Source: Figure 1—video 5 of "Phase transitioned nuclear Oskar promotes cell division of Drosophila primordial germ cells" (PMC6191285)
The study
The authors examine the physical properties of germ granules, membraneless RNA-protein bodies, in early Drosophila embryos and cultured cells, and ask how these relate to germ cell function.

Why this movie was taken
It belongs to a set of fluorescence loss in photobleaching (FLIP) tests on live embryos at nuclear cycles 1 to 5. A small square (3 µm side) is bleached continuously with a 488 nm laser while an image is taken every second for four minutes, after five pre-bleach images. The granule protein is GFP-tagged: by its place in the text Vasa:GFP, though companion movies use Osk:GFP. The caption puts the bleached square outside the embryo, as a control for bleaching by imaging alone; the file may instead be a companion movie with the square in the middle of the germ plasm, so its position is unsure. One panel shows the germ plasm at the embryo's posterior. Colours are pseudo-colours for intensity (bar 0 to 4095: black/blue low, red/white high). No clock or scale bar.

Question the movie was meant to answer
How does fluorescence in different parts of the germ plasm change over time during continuous bleaching of one square?

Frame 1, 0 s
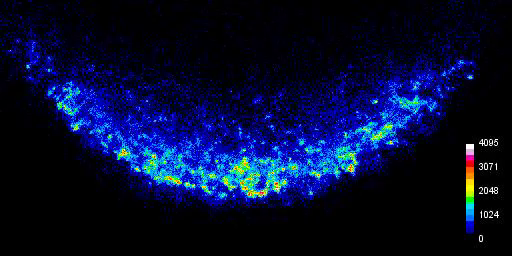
The germ plasm fills the posterior pole of a syncytial embryo, a shared cytoplasm with no cells yet. Here the mother has stored the protein and RNA that will later instruct the germ cells. In other work, Oskar builds this plasm and recruits Vasa, a DEAD-box RNA helicase, into germ granules that hold RNAs such as *nanos*. Having no membrane, these granules can in principle trade protein with the cytoplasm around them. The GFP tag, probably on Vasa, reports both pools.

FLIP tests that trade. If protein leaves granules and diffuses through the bleached square, distant granules should dim too; tightly held protein should stay bright. With the square outside the embryo, any loss would instead reflect imaging alone.

At the start, the tagged protein is concentrated in a crescent against the cortex, densest near the pole and thinning up both flanks and into the interior. Within it, bright granules or unresolved clusters sit in a weaker haze, which probably combines dispersed protein with small or out-of-focus granules. Near the pole, granules partly ring a small dim pocket, perhaps a yolk or lipid body that excludes them. No nuclei or pole buds are evident, consistent with cycles 1 to 5. A single frame cannot show exchange, so this is the baseline.

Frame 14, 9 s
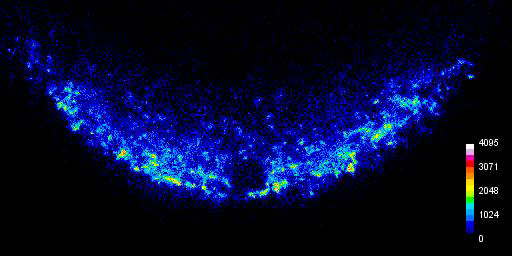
The laser has destroyed the GFP signal in a patch of germ plasm at the pole between 4 and 6 s; about nine-tenths is gone by 7 to 10 s. This settles the earlier doubt: the square lies in the germ plasm, so this is the test and not the outside-embryo control. The tagged proteins are probably still there, only no longer fluorescent.

Granules bordering the patch survive. The cortical arc of the former ring stays visible at about half its starting brightness, and the cluster at the patch's corner keeps about nine-tenths. The patch is still about 3 µm wide, the size of the square, so most granule protein has not mixed across its border within seconds. The dark patch cannot by itself show that nothing enters, because arriving protein is bleached too.

The margin has already lost something: germ plasm within about 0.75 µm of the square is down by about a quarter on both flanks and on the interior side. Diffusing protein or spread of the laser light could do this so early. Distant granules keep their places and have lost only about 5% of their signal, so four or so seconds of bleaching has not drained them.

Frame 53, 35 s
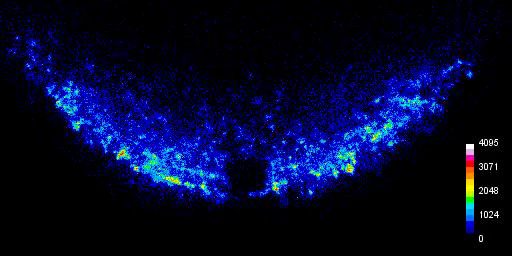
The germ plasm outside the square loses signal in a graded way through the first half minute of bleaching, most at the margin and least far away. The patch is almost completely dark. Germ plasm within 0.75 µm of it is down to a little over half its starting signal, at 1.5 to 3 µm to about three-quarters or more, and beyond 8 µm it keeps about 92%. Bright granule clusters and the weaker haze dim by similar fractions at equal distance, so this is not only a loose pool between granules being drained.

The clusters along both flanks stay recognisable in the same places, so few can be carrying their protein into the laser. Exchange would have to come from molecules leaving granules and wandering into the square. A graded loss is what that predicts, but stray light falling off around the square predicts it too.

The corner cluster has lost about 30% while keeping a strong core. The thin cortical arc under the square has lost about 80% by 21 s without shifting; lying at the very edge of the square, it is the likeliest to be bleached directly. So most granule protein away from the margin is retained so far, with loss already reaching a few micrometres.

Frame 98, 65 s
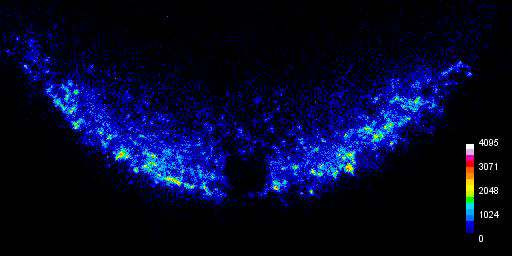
The zone of loss around the square keeps deepening through a full minute of bleaching. Germ plasm within 0.75 µm has fallen from a little over half to about two-fifths of its starting signal, and at 1.5 to 3 µm from about three-quarters to about two-thirds. Beyond 8 µm it still keeps about 88%. The dark zone, measured where signal is half that of distant germ plasm, has grown slightly to about 4 µm across, so a graded halo surrounds the square.

The corner cluster beside the square shares in this: it loses about another fifth in this interval, although its bright core flickers. The cortical remnant is down to about a tenth of its start and now fades more slowly. The slowing at the margin means that the easily lost signal went first and a slower fraction remains, which could be a mobile pool followed by slow release, or granules sitting at different depths in the stray light.

Granule groups on both flanks hold their places, so material is not being stirred into the laser. The halo rules out the view that granules beside the square keep everything, while the small loss far away still argues against rapid mixing through the whole germ plasm.

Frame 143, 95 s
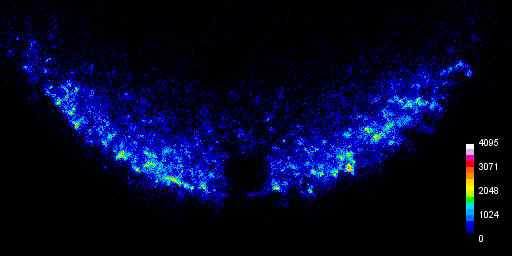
The germ plasm around the square goes on losing signal after about a minute and a half of bleaching, but more slowly. The margin within 0.75 µm falls from about two-fifths to about a third of its start, and at 1.5 to 3 µm to about three-fifths. Far from the square the fall is small, from about 88 to 84%. Individual granules rise and fall between frames, but groups of them decline together, and less with distance.

The corner cluster beside the square is only slightly weaker than at 65 s, at about half its starting signal, and the cortical remnant persists as a faint strand at less than a tenth. The slowing leaves a fraction that is hard to remove even beside the laser. That fits protein held tightly in granules with a smaller or faster-released part already gone, though stray light acting on granules at different distances would also slow in this way.

The same clusters keep their places and neighbours on both flanks, including the chain lying against the cortex, so flow is not feeding the loss. If granules trade most of their protein with the wider germ plasm, they do so over minutes.

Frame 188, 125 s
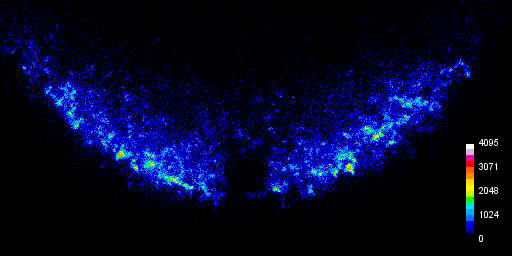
The germ plasm near the square continues its slow loss at about two minutes, while most of the distant signal remains. Germ plasm within 0.75 µm of the square is now at a little over a quarter of its start, against about four-fifths beyond 8 µm. The dark zone is about 5 µm across at half the distant level, clearly wider than the 3 µm square.

The corner cluster shows why single granules mislead over short times. Its core brightened around 101 to 110 s and then settled back to about its 95 s level, a rise too brief and small to be real refilling and probably due to noise or small focus changes. Taken from the start it has still lost about half its signal. The cortical remnant barely changes.

The faint clusters just interior to the square stay in place and remain detectable, but they keep only about two-fifths of their starting signal. Loss therefore extends inward as well as along the cortex, in material that has not moved. This is compatible with slow release of protein into the laser over minutes, or with repeated weak exposure to its scattered light.

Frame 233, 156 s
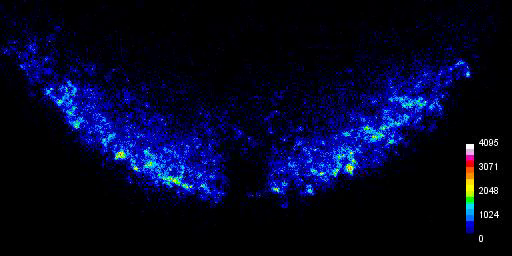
The germ plasm keeps its graded loss around the square after about two and a half minutes, and little new happens in this interval. The margin within 0.75 µm is down to about a quarter of its start, while distant germ plasm keeps about 78%. The corner cluster drifts down slightly and the cortical remnant is just detectable.

The weak haze between granules is informative. A freely diffusing protein, even at about 1 µm² per second, could by now have wandered roughly 20 µm, so a large free pool should be drained nearly evenly across the germ plasm. Instead the haze is thin close to the square and much better kept farther off, and at equal distance it dims by about the same fraction as brighter clusters. Much of it is therefore probably small or out-of-focus granules rather than free protein, although unbleached protein arriving from deeper cytoplasm could also replenish it.

Neighbouring clusters keep their outlines and spacing, with no visible merging or rounding. In other work germ granule fusion was seen in pole cells at nuclear cycle 14 but not at earlier stages [PMC10128949]. Unresolved clusters cannot reveal whether each granule is liquid or solid inside.

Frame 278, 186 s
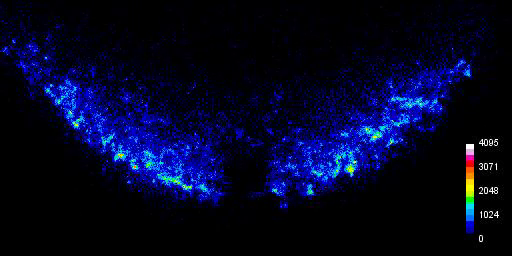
The halo of loss around the square deepens a little further by about three minutes, while clusters stay in place. The dark zone is now between 5 and 6 µm across at half the distant level. Germ plasm 1.5 to 3 µm away keeps about half of its starting signal, and germ plasm beyond 8 µm about three-quarters.

The corner cluster beside the square lost its brightest core by about 166 s and has not regained it. With about 45% of its starting signal left, this fits its decline since bleaching began. The next cluster, roughly one square's width from the dark zone, did not dim in this interval and keeps about two-thirds of its start, as expected if loss falls off with distance.

One small cortical cluster on the same flank runs the other way: it has brightened by about a third since 156 s. It may be gathering protein or simply moving into focus, and it shows that focus and small movements add to every single-granule trace.

Slow turnover would probably help keep protein at the pole until germ cells form. Slow exchange remains a possible source of the halo, as does stray light.

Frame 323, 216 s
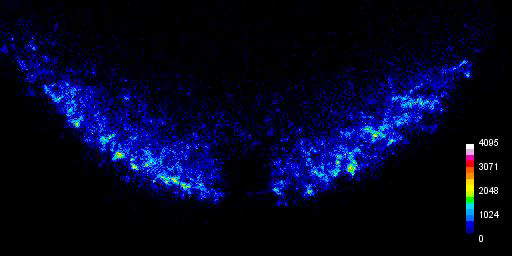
The germ plasm near the square is still losing signal at about three and a half minutes. The corner cluster falls by roughly a further eighth, to about two-fifths of its starting brightness, and the dark zone widens to a little over 6 µm across at half the distant level. Distant germ plasm changes little, from about 74 to 72% of its start.

The continued fall beside the square is what slow exchange with the bleached zone predicts, and a graded edge is also what repeated local hand-offs of protein between neighbouring granules would leave. Weak laser light reaching past the square would produce the same shape, so the gradient alone cannot name the cause. The contrast between near and far does show that whatever removes the signal acts over a few micrometres and not across the whole germ plasm.

The cortical remnant is now close to the limit of detection, and the weak clusters interior to the square remain in place at about a quarter of their start. Recapture of released protein by nearby granules could be one reason why loss stays local.

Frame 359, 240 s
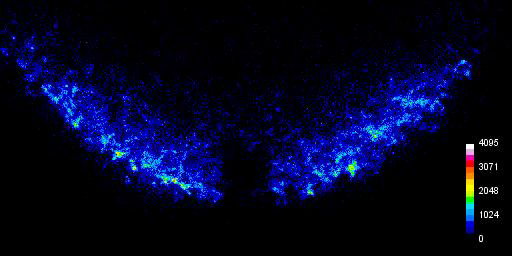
The germ plasm ends four minutes of bleaching with a graded zone of loss around the square and much better retention elsewhere. Relative to germ plasm beyond 8 µm, about a quarter of the signal is left within 0.75 µm, two-fifths at 0.75 to 1.5 µm, three-fifths at 1.5 to 3 µm and about 85 to 88% from 3 to 8 µm. The corner cluster has fallen to a little over a third of its starting brightness. The cortical remnant, traceable until about 228 s, is now lost in the noise.

The clusters along the flanks keep their order, displaced by no more than a few tenths of a micrometre, so granules are not delivering themselves to the laser. Distant germ plasm has lost about 31%, about as much as in the companion recording with no hole, so imaging alone could account for it.

The simplest reading is that most tagged protein away from the square is held in nearly stationary granules. The marginal loss may be slow exchange over a few micrometres or stray laser light. Retention could reflect strong RNA–protein binding or a gel-like interior, which this test cannot separate.

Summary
The germ plasm concentrates maternal protein and RNA at the posterior pole, and in other work Oskar recruits Vasa to it [PMC5458760]. At 0 s the GFP-tagged protein, probably Vasa, forms a cortical crescent of granule clusters in weaker haze. The laser destroys the signal in a 3 µm patch at the pole between 4 and 6 s. Around it a graded zone of loss appears within seconds and deepens for four minutes: where signal is half that of distant germ plasm, the dark zone is about 3 µm across at 11 to 15 s, 4 µm at 65 s, 5 µm at 125 s and 6.5 µm at 240 s.

Clusters stay recognisable in nearly fixed order to 240 s, displaced by a few tenths of a micrometre at most, so the germ plasm is not stirred and few granules carry protein into the laser. The cluster at the patch's corner falls to about 70% at 35 s, half at 125 s and a little over a third at 240 s, with brief flicker on top. Germ plasm beyond 8 µm keeps about 69%.

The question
This movie answers it well for where and when signal is lost, but not for why. Fluorescence in the square is nearly gone within seconds. The cortical arc at its edge loses about 80% by 21 s and disappears after 228 s. Relative to distant germ plasm, about a quarter of the signal is left within 0.75 µm at 240 s, three-fifths at 1.5 to 3 µm and 85 to 88% from 3 to 8 µm. Bright clusters and haze of matched distance lose similar fractions near the square, so the loss is not only a loose pool draining. The pattern rules out rapid mixing of most granule protein through the germ plasm and is compatible with slow exchange acting over a few micrometres.

Imaging alone could explain the distant loss: a companion recording without a hole (one recording, filed under two captions, so its tag is unsure) also ends near 69%. Stray laser light remains a rival for the marginal loss, because the Osk:GFP companion ends with a similar profile. Before about 35 s, however, germ plasm beside the square dims more in this movie than with Osk:GFP, which may hint at a more mobile Vasa fraction or at a stronger laser dose.

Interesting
1. The haze interior to the square thins more than flank haze of matched brightness and distance: at 1.5 to 2.5 µm about a fifth remains at 240 s, against over two-fifths on the flanks. The interior may exchange protein more freely, though scattered light or cytoplasmic movement could do the same. Confidence is moderate for the loss, low for its cause. Repeat in fixed embryos, where exchange is absent, and measure protein mobility by fluorescence correlation spectroscopy.

2. One small cortical cluster near the square brightens by about a fifth from 0 to 240 s, mostly after 156 s, while its surroundings dim. The outermost rim of the germ plasm on both flanks also keeps its signal while deeper layers fade, so a slight outward shift or focus change is as likely as capture of protein. Confidence is low. Fast z-stacks with a second granule label would distinguish these.

3. Granules partly ring a dim pocket at 0 s, and clusters elsewhere keep their places for four minutes. Yolk or lipid bodies may shape where granules sit, and the cortex may anchor them; in oocytes, long Oskar anchors germ plasm by remodelling actin [PMC8064586]. Confidence is moderate for the stability, low for the pocket's identity. Label lipid and yolk, and track granules after actin or microtubule disruption.

